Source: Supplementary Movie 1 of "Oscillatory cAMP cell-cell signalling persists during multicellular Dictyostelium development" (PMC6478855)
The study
The authors express a FRET reporter for cAMP in the social amoeba Dictyostelium discoideum. Starving Dictyostelium cells gather into multicellular aggregates, and the authors use the reporter to follow cAMP inside cells during development.

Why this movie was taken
It is part of the basic description of the reporter, a high-affinity Epac1-based probe with turquoise as donor and Venus as acceptor. Aggregating cells are filmed at 60x; the strain is not named for this movie (probably the Ax2 wild type). The single grey panel shows the FRET ratio, blue emission divided by green emission (465/525 nm), not the raw fluorescence. A higher ratio reports more intracellular cAMP; brighter grey is presumably a higher ratio. The blue and green images are taken one after the other, so the ratio combines two successive exposures. One frame every 30 s, about 42 min in total, played at 30 frames per second. No scale bar or clock is printed.

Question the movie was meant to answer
How is the probe distributed inside aggregating cells, and how does the FRET ratio behave over space and time?

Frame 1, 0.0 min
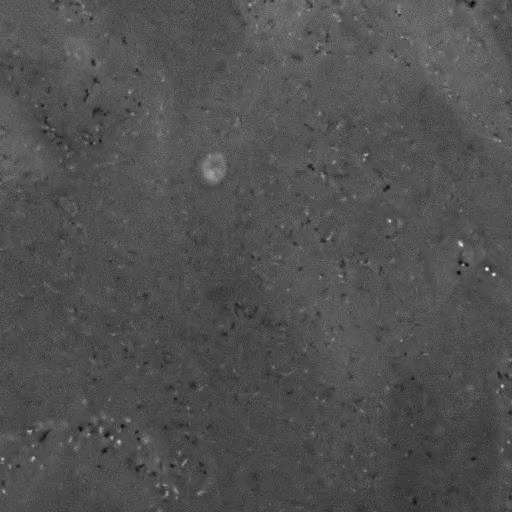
Starving Dictyostelium cells gather by relaying cAMP. From other work, extracellular cAMP binds the receptor cAR1, which drives both chemotaxis and the adenylyl cyclase ACA; the cells secrete the new cAMP to their neighbours, then adapt while phosphodiesterases clear the signal. In early aggregation this yields waves roughly every six minutes (5.6 min in PMC6345914). The Epac1 probe reads the intracellular side of this loop: cAMP binding opens it, FRET falls and the 465/525 ratio rises. The movie asks whether that ratio is even within cells and whether it pulses through the group.

At this moment the cells of the upper field hold a displayed ratio about 13% above those of the lower field, highest toward the upper corners. That could be one phase of a cAMP wave, but one frame cannot separate it from uneven background. Most outlines almost vanish, as expected if the cells are closely packed and the ratio cancels differences in probe amount, so this is not an empty field. One small rounded body stands out with a high ratio. It is narrower than the speck-rich patches, so it may be a small or rounded-up cell, or only part of one; it may hold more cAMP, or be stressed, dying or autofluorescent. The bright and dark specks, sometimes side by side, are probably small, fast-moving accumulations of the probe, perhaps on vesicles, caught at different places by the two exposures, rather than local cAMP hotspots.

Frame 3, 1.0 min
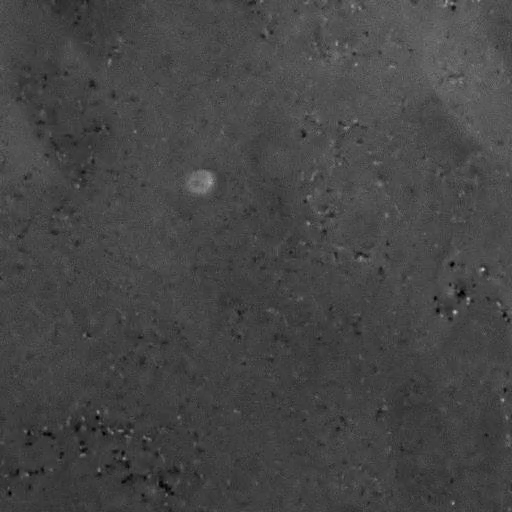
The cells are clearing intracellular cAMP together: over this minute their displayed ratio falls by about 14%, which reads as the falling flank of a pulse. Degradation by phosphodiesterase and secretion would do this once ACA adapts. The fall is uneven in time: the centre, left and lower field have already lost 14–17%, the upper right only about 10%. Bleaching or a lamp change should dim every cell at once, so a signal passing through the group fits better.

The higher-ratio zone at the upper right is therefore probably made of cells that have not yet cleared their cAMP. Its oblique border stays almost in place, so it is likely a boundary between neighbouring cells or groups that respond at slightly different times.

The high-ratio body shifts by less than its own diameter, mostly in the second half-minute, and its outline changes. It may be crawling or being carried. Its ratio falls a little with its surroundings but stays far above them, so something lasting, beyond the shared pulse, sets it apart. The specks rearrange every frame but stay clustered in the same areas, as mobile probe accumulations confined within cells would.

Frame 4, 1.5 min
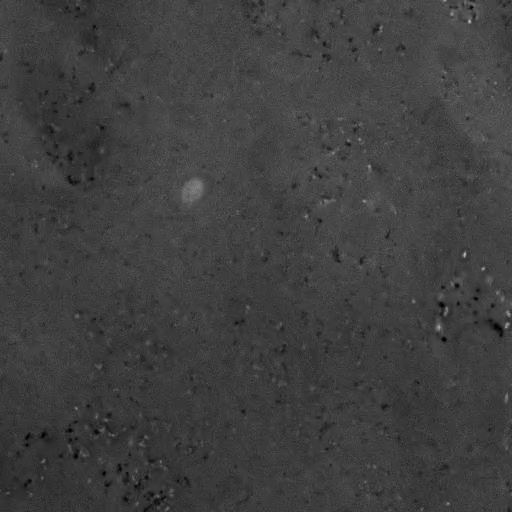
The cells complete their clearance of cAMP and approach the bottom of the pulse. The field's displayed ratio has dropped by about a fifth since the start, and in this half-minute the largest loss, about 11%, comes in the upper-right zone that had lagged behind. So the decline reaches these cells after their neighbours, which supports a moving phase of signalling over bleaching or a fixed difference between groups. What remains of the zone's border stays roughly in place, as a boundary between cells would.

The high-ratio body moves again by about half its diameter and becomes a smaller, tilted oval. That step is compatible with crawling, though neighbours could be pushing it or it could be shifting in depth. It dims slightly along with the group but remains well above its neighbours, so whatever sets it apart persists. The specks reshuffle within the same areas.

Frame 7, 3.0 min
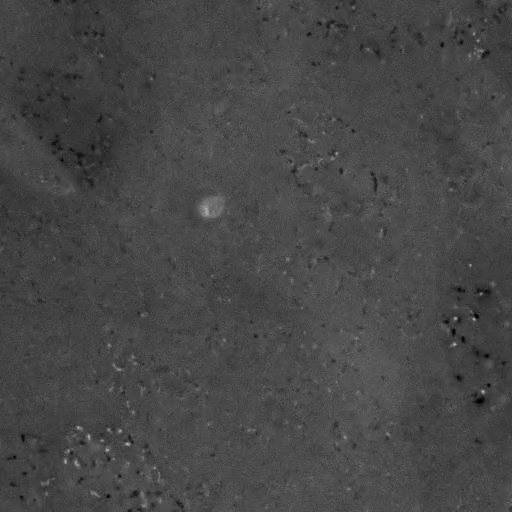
The cells launch a new cAMP pulse, and it travels. The ratio sits at its lowest for about half a minute, then climbs by roughly a fifth in the lower half of the field while the upper half gains only about 5%. So the rise begins in the lower centre and spreads upward from cell to cell, as expected when secreted cAMP activates cAR1 and ACA in the next cells. A drifting lamp or focus would not give this order.

Not every cell joins at once. The speck-rich patch at the upper left stays low and now stands out sharply against the cells beside it, and the patch at the right edge also lags. Cells probably switch as units, each with its own delay. The right-edge patch lengthens and shifts along the edge, so moving cells carry their specks with them.

The high-ratio body first turns almost on the spot, then moves on by about its own diameter and rounds up, with brighter spots inside. Its own ratio rises modestly with the group, so either it shares the pulse or light from cells above and below adds to its signal.

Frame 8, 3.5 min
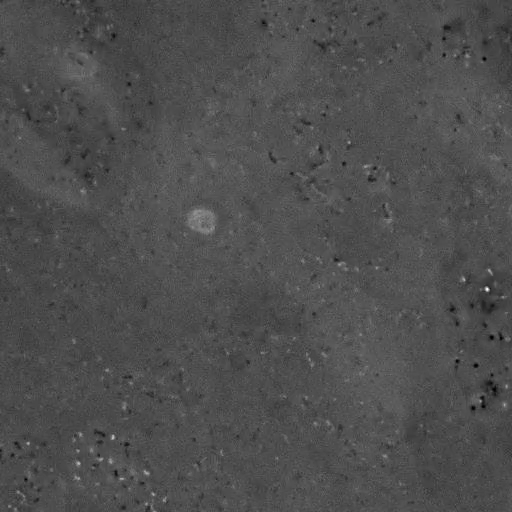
The cAMP pulse reaches the upper field. In this half-minute the ratio rises everywhere, but most strongly in the upper left, by about 15%, and the upper right, by about 11%, against 6–8% lower down where cells responded first. The speck-rich patch at the upper left, low until now, climbs quickly toward its neighbours. This is what relay predicts: distant cells make their cAMP later, after the signal has passed through the cells between.

Cell movement adds local detail. A diffuse, higher-ratio band appears along the upper side of the patch, with a rounded spot at its outer end, while a similar band on the lower side persists. These are probably neighbouring cells flanking the patch, or cells moving into the focal plane, but such shifts could not raise the whole field.

The high-ratio body moves by about half its diameter, away from its earlier inner bright spots, which vanish. Its own ratio barely changes while its surroundings rise, so it only looks less prominent.

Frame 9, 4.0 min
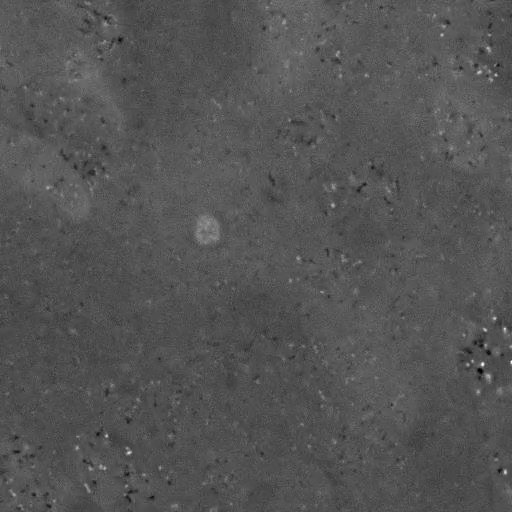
The cells continue up the flank of the same pulse: the ratio rises by another 8% or so overall, about 10% in the upper half and nearly 5% in the lower half, which is already close to its plateau. The front has now passed from bottom to top. The lower-centre cells crossed their halfway level roughly 0.9 min before those at the upper edge, a delay that relay through a continuous layer of cells explains well.

Within that wave, individual cells can be picked out. The lower band beside the upper-left speck-rich patch ends in a rounded, cell-sized outline with specks inside, while the oval on the upper band has blurred, so cells are crawling or shifting in depth as they signal. The patch between the bands has nearly caught up with them. A diffuse zone at the top centre also brightens, as part of the late response there.

The speck-rich patch at the right edge contracts toward its middle, as if its cells are rearranging. The high-ratio body moves by less than half its diameter and keeps its high ratio.

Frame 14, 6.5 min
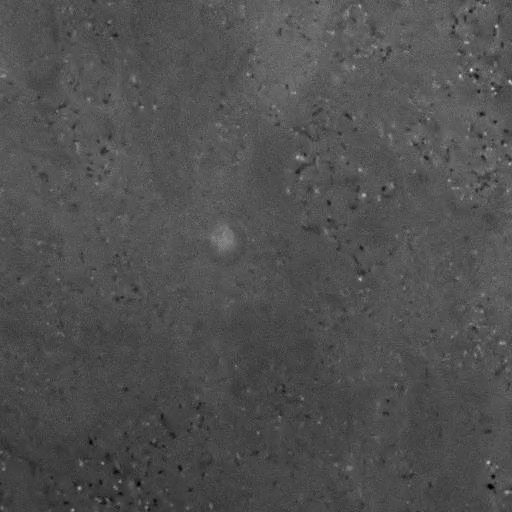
The cells hold high intracellular cAMP for about two minutes and then begin to clear it. The ratio levels off at its peak between 4.5 and 6.0 min, so synthesis and removal are roughly in balance. By 6.5 min the lower left has lost more than a tenth while the upper right is hardly changed. Clearance thus starts in the lower field, where the rise also began, as expected if each cell adapts a fixed time after it was stimulated.

The upper-left bands lose definition and fade close to their surroundings, partly because the neighbouring cells have caught up and partly because cells keep shifting. The top-centre zone stays raised, in line with its later place in the wave. At the right edge the speck-rich patch breaks up or leaves the field, while specks spread through the upper right.

The high-ratio body travels about its own diameter overall. It briefly dims and shrinks near 5.5 min, at the height of the pulse, then recovers with blurred edges and a darker surround. A shift through the focal plane explains this better than a loss of cAMP.

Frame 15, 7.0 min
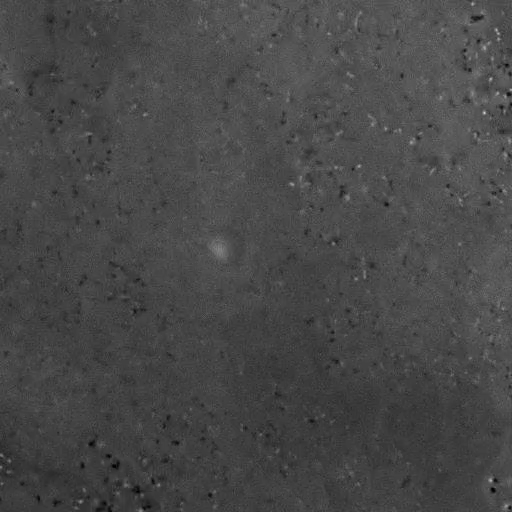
The cells end this pulse in a rapid, shared fall, losing about a tenth of their displayed ratio in half a minute, the fastest drop so far. The upper-left and top-centre cells, which had stayed high, now fall most, while the upper right remains the highest. The clearance that began in the lower field has therefore moved upward, leaving the upper-right cells for last. Phosphodiesterase, secretion and silenced ACA would together bring cAMP down at this speed. The ordered timing makes a lamp or focus change an unlikely cause.

Specks reshuffle as before, but on the left many are now dark without an obvious bright partner. A probe accumulation that moved far, or out of the focal plane, between exposures could leave only one mark; some dark specks may instead be structures that exclude the probe.

The high-ratio body moves by a little under half its diameter and narrows to a tilted oval. Its ratio drops in step with its surroundings but stays above them.

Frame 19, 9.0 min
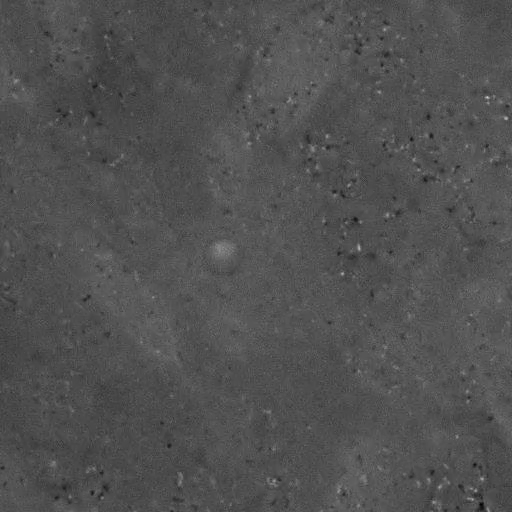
The cells start a second full cAMP pulse. The ratio bottoms out near 7.5 min, a little later in the upper field, then climbs by nearly a fifth by 9.0 min. Again the lower edge leads, passing halfway near 8.2 min, and the upper-left and top-centre cells follow about a minute later. The field-wide rise comes about 5.4 min after the previous one, matching the 5.6 min period reported for early aggregation (PMC6345914). Two pulses with the same direction of travel point to a repeating source beyond the lower edge.

Individual cells show within the rise. An oblique, elongated shape beside the high-ratio body stands out at 8.5 min and persists, and another with a distinct border appears at the top centre by 9.0 min. They are probably elongated cells, or short files of them, with higher ratios than the cells around them.

The high-ratio body stays nearly in place and rounds up, while its dark margin shifts from one flank to another. Displacement between exposures or defocus may shape part of its contrast.

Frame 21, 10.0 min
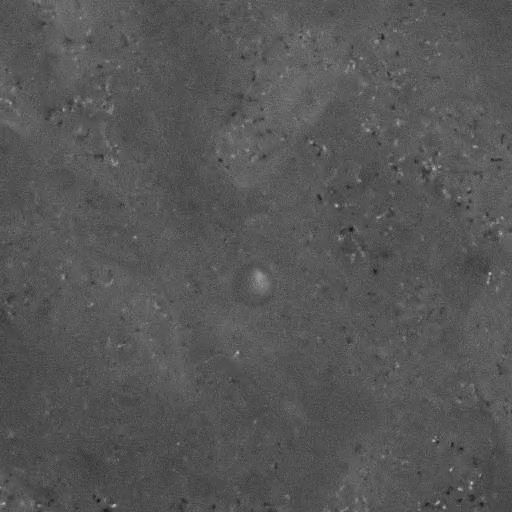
The cAMP pulse reaches the upper cells. The ratio rises by a further 7% over this minute, about 11% in the upper left and 8–9% in the upper right, but only 3–5% in the lower half, which is nearing its plateau. The same order as in the previous pulse supports relay along a consistent path.

Cells rearrange at the same time. The top-centre group first shows a sharp, rounded border, with a second lobe extending toward the high-ratio body; half a minute later that lobe contains scattered specks and the upper border has softened. Cells are probably pushing into this plane while their cAMP rises. The oblique shape on the left broadens and blurs, and cells at the upper left brighten beside a darker corridor.

The high-ratio body makes its longest move so far, about two of its diameters on a nearly straight path away from the upper left, faster in the second half-minute, and keeps its high ratio. The run coincides with rising cAMP; in other work cell speed and cAMP oscillate nearly in phase during early aggregation (PMC6345914). A cell crawling or a body carried by crawling neighbours would both fit.

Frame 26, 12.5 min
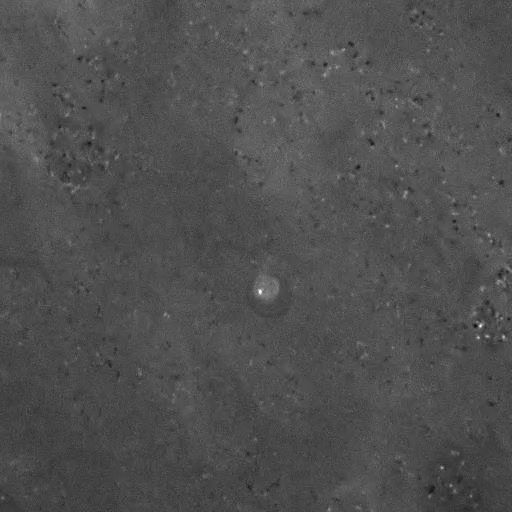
The cells hold the top of the second pulse from about 10.5 to 11.5 min and then clear their cAMP again. By 12.5 min the lower half has lost 10–11% and the upper half only about 5%, so clearance once more begins in the lower field. The peak near 11 min follows the previous one by about 5.5 min. Rise, plateau and ordered fall have now repeated, which is the signature of periodic ACA activation and adaptation.

Two neighbouring oblique bands on the left and below the high-ratio body keep their alignment until 12.0 min before fading with the fall, and the top-centre group keeps a rounded lobe. Such lasting local contrasts probably reflect particular cells, on top of the wave they all share. Speck-rich patches re-form at the upper left and right edge, so these cells seem to move without losing their specks.

The high-ratio body stops its fast run, drifts about half a diameter, and ends round and sharply outlined. From 10.5 min it retains one very bright inner spot, which lasts too long for a chance displacement between exposures. This may be an autofluorescent inclusion, or probe in an acidic compartment that dims Venus.

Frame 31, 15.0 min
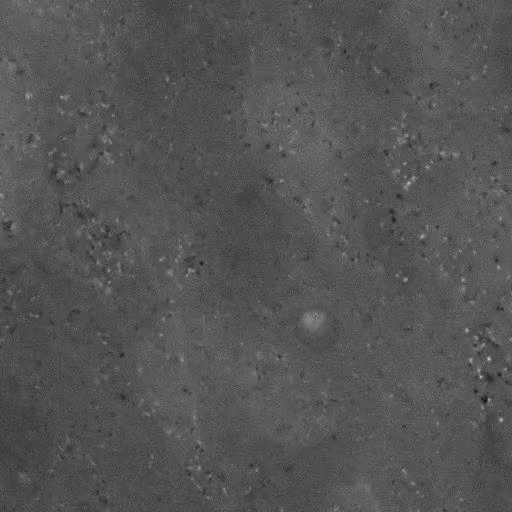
The cells begin a third cAMP pulse while migrating against it. After a trough near 13.0 min, shallower than the last two, the ratio climbs back by about a tenth. The lower half passes halfway around 13.5–14 min and the top edge near 15 min, so the wave again runs upward, more slowly than before. Meanwhile the left speck-rich patch advances steadily toward the bottom by about a fifth of the field, the right-edge patch follows more slowly, and the lower-right one leaves. A faint oblique line in the lower field stays put, so stage drift is unlikely. In other work, Dictyostelium migrates counter to the running waves (PMC6555803), which takes cells toward the source; an aggregation centre or stream beyond the lower edge would explain both directions here.

The top-centre group also extends downward from 14.0 min, its speck-lined edge bordering a low-ratio zone. The shallow trough suggests that cells clear less cAMP before the next signal, or are losing synchrony.

The high-ratio body covers a little over two diameters, pausing between 13.5 and 14.5 min. Its bright inner spot is gone from 13.0 min, which weakens the case for stress.

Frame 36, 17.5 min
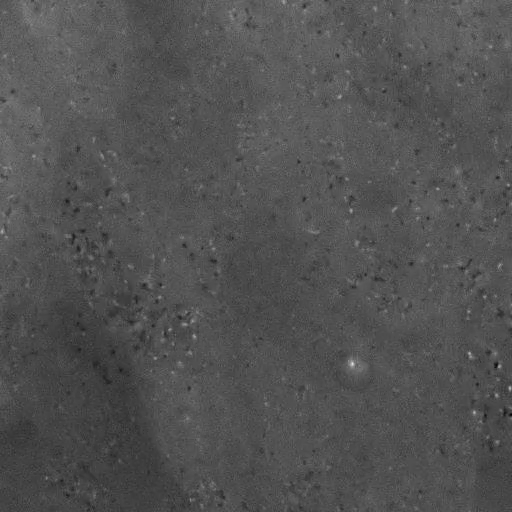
The cells pass the third peak near 16 min and clear their cAMP in order: the lower field passes halfway down by about 16.6 min and the upper edge about a minute later. At 17.5 min the lower left has lost about 9%, while the upper left is still higher than at the start of this interval. The swing is smaller than in the first two pulses.

A sharp boundary also forms in the lower left. From 16.0 min a straight-edged low-ratio zone darkens against a higher-ratio group. Part of that darkening is the falling wave, but the border then stays nearly in place while the wave moves on, so it is probably the flank of a cell or stream beside cells, or space, with a lower ratio. Two neighbouring speck-rich patches advance along it and converge as the cells move toward the bottom and obliquely right. The top-centre group loses contrast by 17.5 min, probably through the arriving fall in cAMP.

The high-ratio body travels steadily for nearly three diameters in almost the same direction, so carriage within the group fits well. Its bright inner spot returns at 15.5 min and persists, partly restoring the case for an inclusion that drifts in and out of focus.

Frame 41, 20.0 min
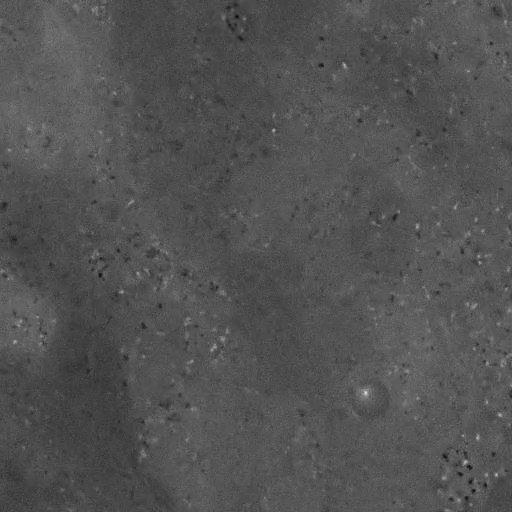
The cells enter a fourth, weaker pulse. Their ratio bottoms out near 18 min, in a trough shallower still, and recovers slowly. The lower right gains 7–8% over the interval; the upper cells fall until about 18.5–19 min and only then begin to rise. The signal therefore still starts in the lower field, now mainly toward the lower right, but the contrast between phases is fading. Growing differences between neighbouring cells in their timing would flatten the average like this.

Migrating cells add lasting contrasts. From 19.0 min a rounded, speck-bearing group with a raised ratio emerges at the left edge, narrowing the low-ratio zone to a corridor beside the stream; cells entering from the side or into focus explain its shape. The stream border shifts only slightly outward, as a cell boundary would. The right-edge patch moves nearly a fifth of the field toward the bottom and inward, while on the left the front of the patch advances and its rear lags.

The high-ratio body slows to about one and a half diameters. It almost matches its neighbours at 19.0 min, then regains its bright core inside a lower-ratio rim. Defocus probably explains the dip.

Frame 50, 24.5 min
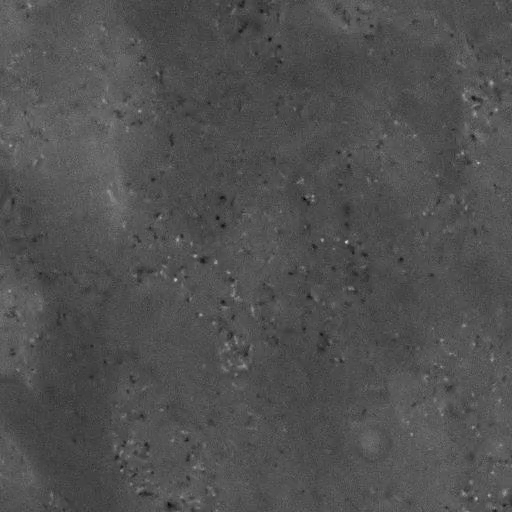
The cells complete the fourth pulse. It peaks near 21 min, about five minutes after the last, first in the lower right near 20.5 min and last in the upper left near 22 min, and reaches its trough near 23 min. The swing is only about 5%, roughly a quarter of the swing around 6–7 min, so the rhythm persists while its shared amplitude decays. Desynchronised cells or weaker ACA responses could both do this; some fading of the probe signal is also possible.

Cell-sized contrasts now rival the wave. The upper-left group stays raised through the trough while its tip advances, as a growing stream or cells entering focus would; locally sustained cAMP is possible. A second raised, speck-bearing group with a sharp flank enters at the upper right from 23.0 min. A speck-rich patch crosses from the upper centre to mid-field after 22.0 min, while the left patch barely advances, so neighbouring cells move at different speeds.

The high-ratio body travels about two diameters. Its bright spot switches sides, supporting a mobile inclusion or a turning cell. At 24.5 min the body blurs and fades to a faint ring, so it has probably left the focal plane rather than lost cAMP.

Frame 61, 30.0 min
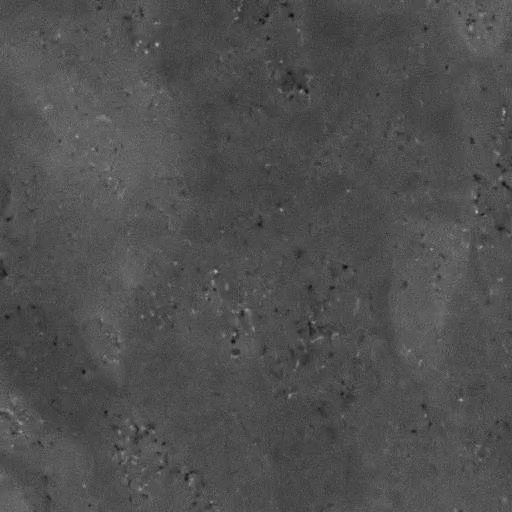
The cells give one more faint shared rise, about 2% overall, peaking near 26.5 min at the usual interval. It shows in the lower right slightly before the upper left, and parts of the centre brighten until about 27.5 min, but many regions no longer rise and fall together and no clean front can be followed. The cAMP rhythm is thus near its end at the level of the group.

Movement now dominates. The upper-left group drives a tapered, higher-ratio tip between its neighbours by about a quarter of the field. The tip advances quickly until 26.5 min, stalls near 28.0 min, then pushes on carrying specks. That is far slower than the earlier waves, which crossed the field in one to two minutes, so a cell, a stream or cells moving into focus fits best. At the right, another speck-bearing group reaches further down, and by 30.0 min stands out as an elongated, sharp-flanked zone. Sustained higher cAMP inside these groups remains possible. Speck-rich patches in the mid-field and lower left stay roughly in place, so neighbours move independently.

The high-ratio body is bright again by 25.5 min, supporting defocus as the cause of its fading. It travels about two diameters and has left through the lower edge by 29.0 min.

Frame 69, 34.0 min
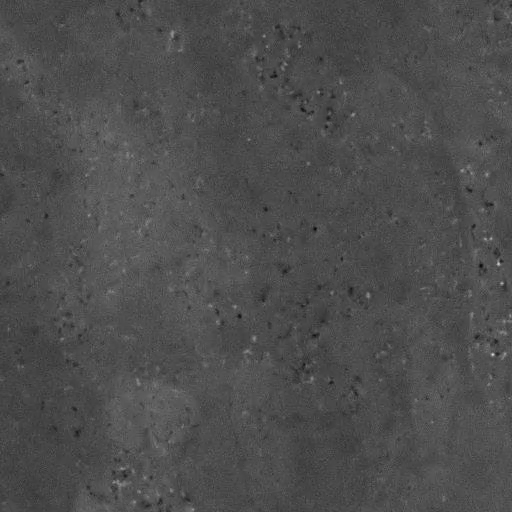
The cells keep streaming but no longer pulse together. Another rise was due near 31–32 min; the average ratio barely moves then, and separate regions drift independently, so shared cAMP oscillation has dropped below what can be seen here.

The tapered higher-ratio tip on the left becomes a separate, rounded body. It pinches in behind by about 31.5 min, advances by roughly its final width, and broadens as it closes on the slower speck cluster ahead. It keeps its raised ratio, carries its own specks and has one continuous outline, so it looks more like a single crawling cell than a stream tip. Some of my "groups" may therefore be individual cells. This outline is about four times as wide as the small high-ratio body seen earlier, which would then be too small for an ordinary whole cell; without a scale bar this stays a guess.

The raised zone at the right loses its sharp flanks by 31.5 min, while the left body persists. Local cAMP clearance or a shift in depth would explain this. The broad upper-left zone drifts downward and fades late. The upper-centre speck cluster stretches into a chain, as an elongating cell or file of cells would.

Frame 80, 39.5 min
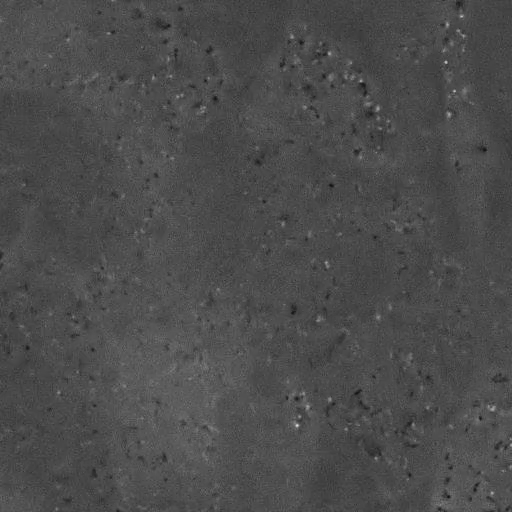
The cells keep moving their higher-ratio territory bodily toward the bottom. The broad zone on the left advances by about a quarter of the field, steadily enough that it now covers the area where the rounded body lay. The earlier cAMP waves covered that distance in about half a minute or less, and in the opposite direction, so migrating cells that each hold a raised ratio, or that differ in depth from their neighbours, fit better. The shared pulses have not returned, near 37 min or at any other time here; the cells continue to migrate without a visible common rhythm.

The rounded body loses its outline by 36.0 min almost in place, while the speck cluster ahead leaves the field. My single-cell reading is therefore less secure: it may have left focus or been overrun.

From about 37.0 min another raised group enters at the upper left. At the upper right, specks line up in a narrow file along a straight flank, probably within an elongated cell or stream. The upper-centre cluster shifts only modestly but re-forms as an arc, perhaps along one cell's margin, while the right-edge cluster advances and then slows, so movement remains uneven.

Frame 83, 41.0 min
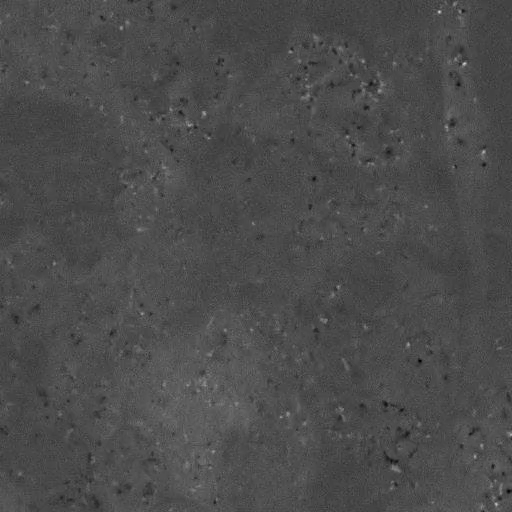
The cells end the interval much as before: still migrating, with no shared rise in cAMP. The broad left zone keeps its raised ratio and shifts only slightly, and the group above it pushes a speck-bearing lobe downward, so these differences still travel with cells.

The clearest activity is inside cells. The upper-centre specks turn from an arc into a closed loop around a nearly speck-free interior by 40.5 min, then into two joined loops. This supports mobile probe accumulations lying along a cell's margin or around a large organelle, though two cells side by side would look similar. The compact cluster in the lower centre lengthens, bends into an arc at 40.5 min and then scatters, probably as specks disperse or leave focus. In the narrow file at the upper right, specks reach further down while the straight flank stays put, so specks or cells are moving along a fairly stable boundary.

Between specks the ratio looks smooth, so I see no convincing cAMP hotspots within cells.

